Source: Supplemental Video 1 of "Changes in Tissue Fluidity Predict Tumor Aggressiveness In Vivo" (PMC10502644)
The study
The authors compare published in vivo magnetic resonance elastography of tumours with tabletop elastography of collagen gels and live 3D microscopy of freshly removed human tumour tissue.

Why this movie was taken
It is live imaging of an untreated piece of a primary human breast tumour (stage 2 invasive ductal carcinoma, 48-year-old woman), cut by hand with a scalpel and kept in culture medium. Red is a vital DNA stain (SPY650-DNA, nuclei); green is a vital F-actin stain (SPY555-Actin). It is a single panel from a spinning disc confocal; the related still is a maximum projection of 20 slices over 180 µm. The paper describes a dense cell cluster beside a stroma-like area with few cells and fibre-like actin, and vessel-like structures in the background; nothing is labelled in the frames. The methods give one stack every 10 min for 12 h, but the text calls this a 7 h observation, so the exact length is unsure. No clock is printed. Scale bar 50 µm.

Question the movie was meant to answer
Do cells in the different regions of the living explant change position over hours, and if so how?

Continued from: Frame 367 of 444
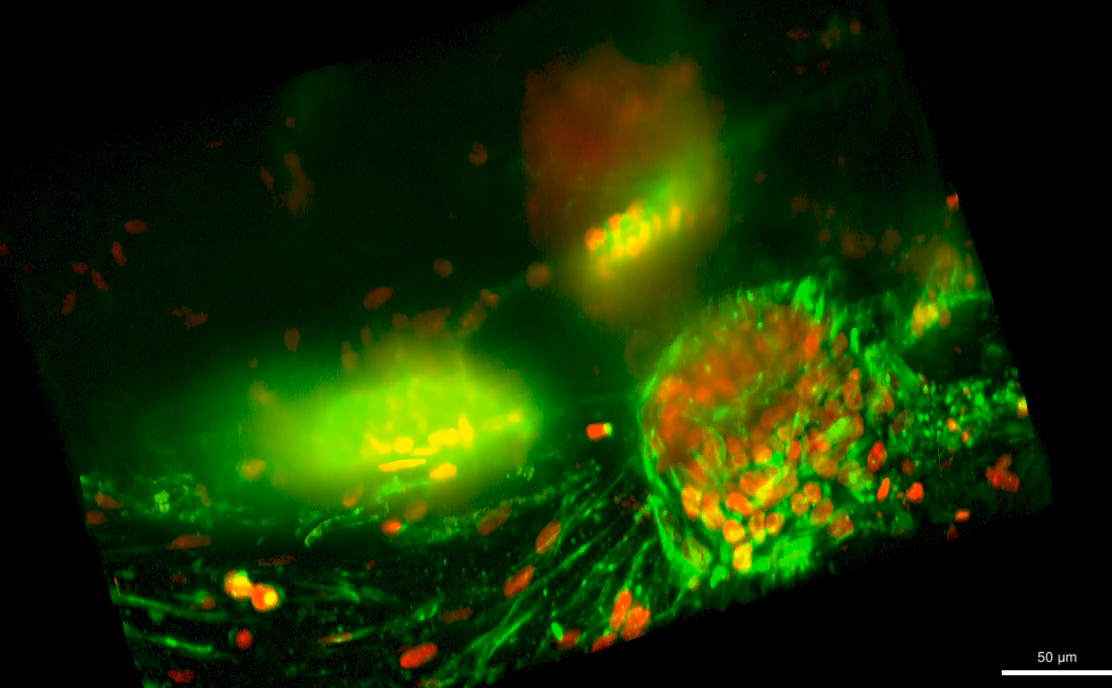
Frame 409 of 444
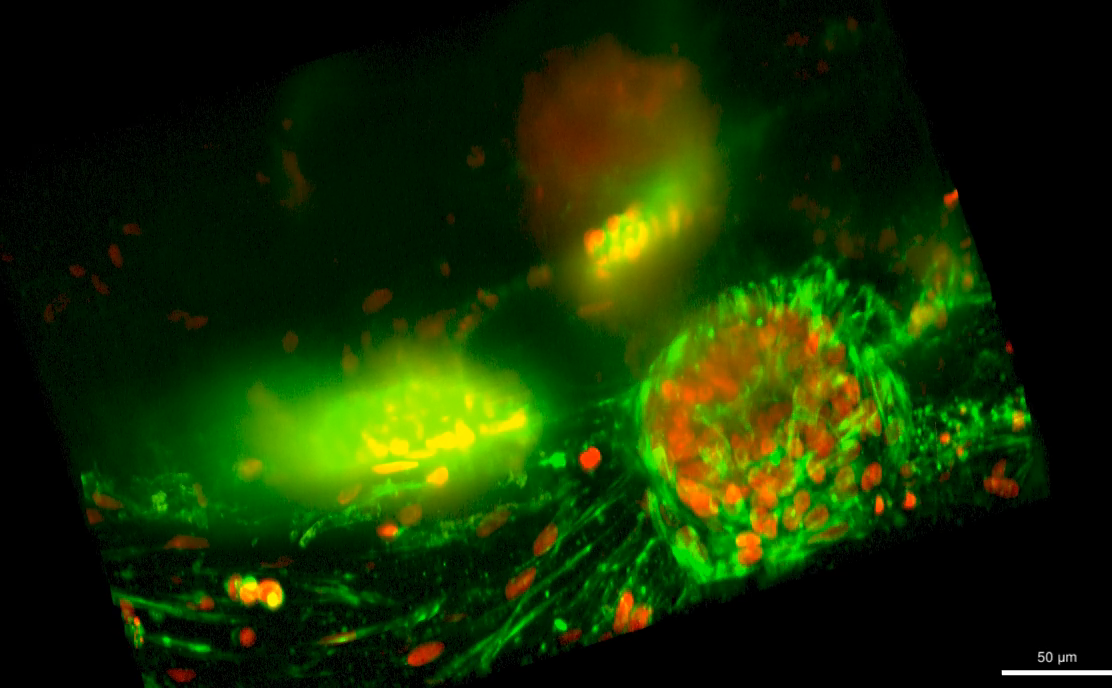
The probable leukocyte reverses twice without entering the nest: it moves slightly nestward, swings about 30 µm outward in half an hour, then returns roughly 15-20 µm. An SPY555-actin patch moves outward ahead of the nucleus, which catches up and overlaps it, as a leading protrusion would. On the return, however, the patch stays put and is left about 15 µm behind, so it could be a stretched rear, a shed fragment or a separate cell.

Cells at the nest's margin now reorganise their actin lengthwise. On the lower flank, actin brightens around a dim nucleus, then stretches and joins the shrinking sheet as a narrow, cup-like band; strands opposite also lengthen into parallel curves. Spindle-shaped cells probably spread around the nest and may bear tension, but force is not measured. The nucleus emerging between the actin patches becomes two-lobed or an overlapping pair; without a visible mitotic figure, division is unsupported.

The deeper arc still encloses the nucleus-poor centre, whose fine actin becomes clearer, though depth shifts may contribute. The stromal pair realigns into a row as the third nucleus separates on its outer side.

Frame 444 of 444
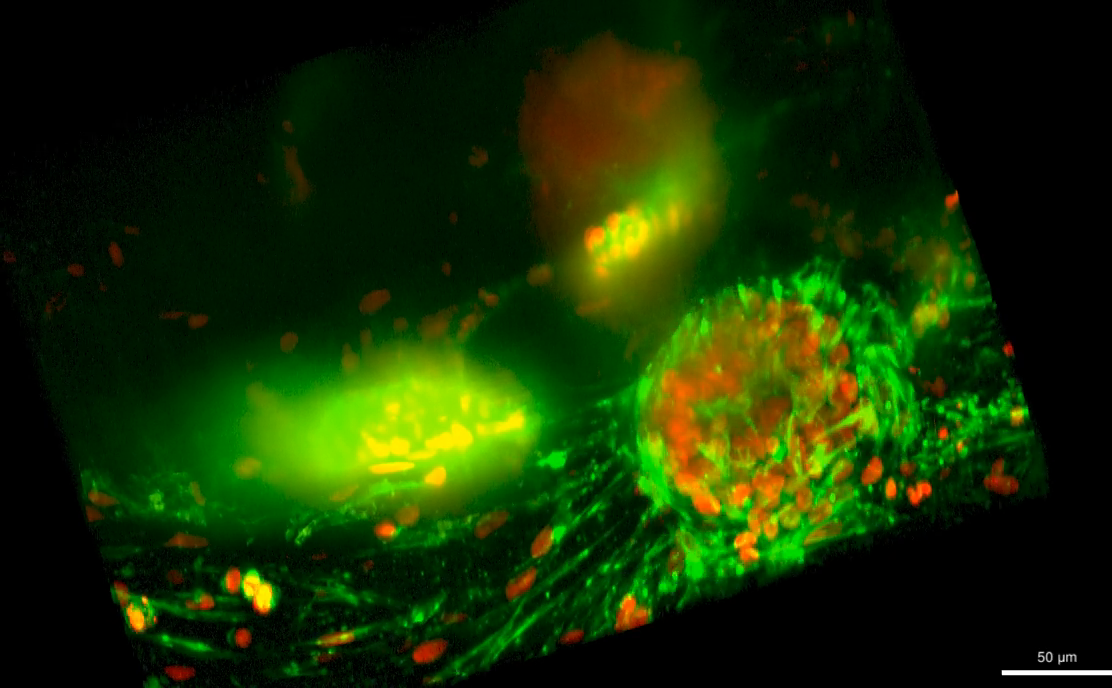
The contacting stromal cells are individually motile, not locked together. At least three compact nuclei pull apart by several micrometres, regroup, and end with one set off from a tilted pair, so the earlier row was a loose group. A bright nucleus also appears near the tissue edge beside an existing actin outline and stays, probably arriving from another depth.

The probable leukocyte swings about 20 µm outward to the SPY555-actin patch, then its nucleus fades. The patch persists in the same place without it, which makes a separate cell or structure more likely than a protrusion of the leukocyte.

At the nest's lower margin, the actin band breaks into patches, leaving a dim nucleus exposed, so any tension it bore was temporary. An actin-rich wedge extends inward from the stroma-facing flank, perhaps a protrusion between cells. The two-lobed nucleus does not separate, giving no support for division.

The deeper arc keeps its outline. Overall, this explant shows wandering single cells in stroma, crawling and remodelling cells at the nest margin, and an interior that keeps its shape while its nuclei rearrange slowly; fibre-rich stroma changes least. True jamming and cell identities remain unproven.

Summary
Cell-cell adhesion, crowding and actomyosin hold the carcinoma cells of a nest together, while stromal cells move singly through unstained matrix. The movie contains 73 distinct stacks, which fits 10-min sampling over 12 h; hours below use that.

By frame 31 (0.7 h), single compact cells were already moving in the stroma; one crossed about 50 µm in 20 min by frame 61 (1.5 h), and the path was run again by frame 103. Between frames 61 and 217 (1.5-5.8 h), the nest's stroma-facing cells loosened into a mosaic of separate nuclei, a large nucleus left the lower margin, and the lower end of the deeper arc separated into single nuclei while its upper part stayed packed around a nucleus-poor centre. The visible area of nest nuclei widened by roughly a third by frame 259, part of it perhaps nuclei coming into focus. Marginal cells built, dismantled and rebuilt actin cables, fans and sheets. From about frame 163, one or two probable leukocytes shuttled along the deeper rim without visibly entering. Between frames 217 and 301 (5.8-8.2 h), a marginal cell spread and crawled nearly 30 µm, then faded. Spindle-shaped cells then slid around the lower flank. By frame 444, the nest appeared as a rounded ring of nuclei wrapped in actin, although a depth shift probably contributes. Most elongated stromal nuclei barely moved.

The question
Yes, cells change position, and the regions differ; the movie answers the question partly. Fibre-rich stroma is the most static: its image of nuclei still correlates about 0.8 with itself an hour later, against about 0.4 for the deeper arc and 0.2 for the stroma-facing mosaic. Single compact cells are the exception, migrating, stopping, reversing and regrouping over 10-50 µm (frames 31-109, 163-265, 367-444) beside elongated neighbours that hold still, which argues against bulk drift. Within the nest, cells move more slowly. Nuclei in the mosaic shift about 5 µm while mostly keeping their neighbours (frames 175-253), whereas at the lower margin two touching nuclei part from about 12 to 26 µm (frames 139-217) and one then crawls away from other neighbours (frame 265). The deeper arc keeps its outline, but not every nucleus in it keeps its place. Sustained neighbour exchange inside the nest, true jamming and cell identity remain unproven, because nuclei overlap in projection, change depth and cannot all be followed in time.

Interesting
1. Actin-rich cells wrap the nest more completely late on. Bright rim actin covers about two thirds of the perimeter at frame 1 and about four fifths after frame 367, spindle-shaped nuclei slide along the flank (frames 283-361), and stromal actin strands become clearer. Fibroblasts or myoepithelial cells could be forming a contractile sleeve; elsewhere, cancer-associated fibroblasts form rings that slide over and compress cancer cells [PMC10618488]. Confidence is moderate for the change and low for the cause, since staining and focus also vary, and no compression is measured here. Test with αSMA and p63 staining, collagen imaging and myosin inhibition.

2. The probable leukocyte patrols the rim but is not seen to enter (frames 163-427). Narrow gaps between collagen fibres force T cells into such back-and-forth movement in human tumours [PMC4600956]; basement membrane or dense matrix may also exclude it. Confidence is high for back-and-forth movement, moderate for a single cell, since two nuclei are seen together at frames 247-253, and low for exclusion. Test with live CD45 labelling, laminin staining and 3D tracking at sub-minute intervals, then matrix digestion.

3. A compact cell group near the hazy background mass shifts about 15 µm, gradually over the whole movie, and a nucleus beside it about 8-10 µm, while stromal fibres shift under 5 µm. Cut tissue could be relaxing or contracting. Confidence is low to moderate, because depth drift in an angled view could mimic it. Test with embedded beads, z-stack registration and myosin inhibition.

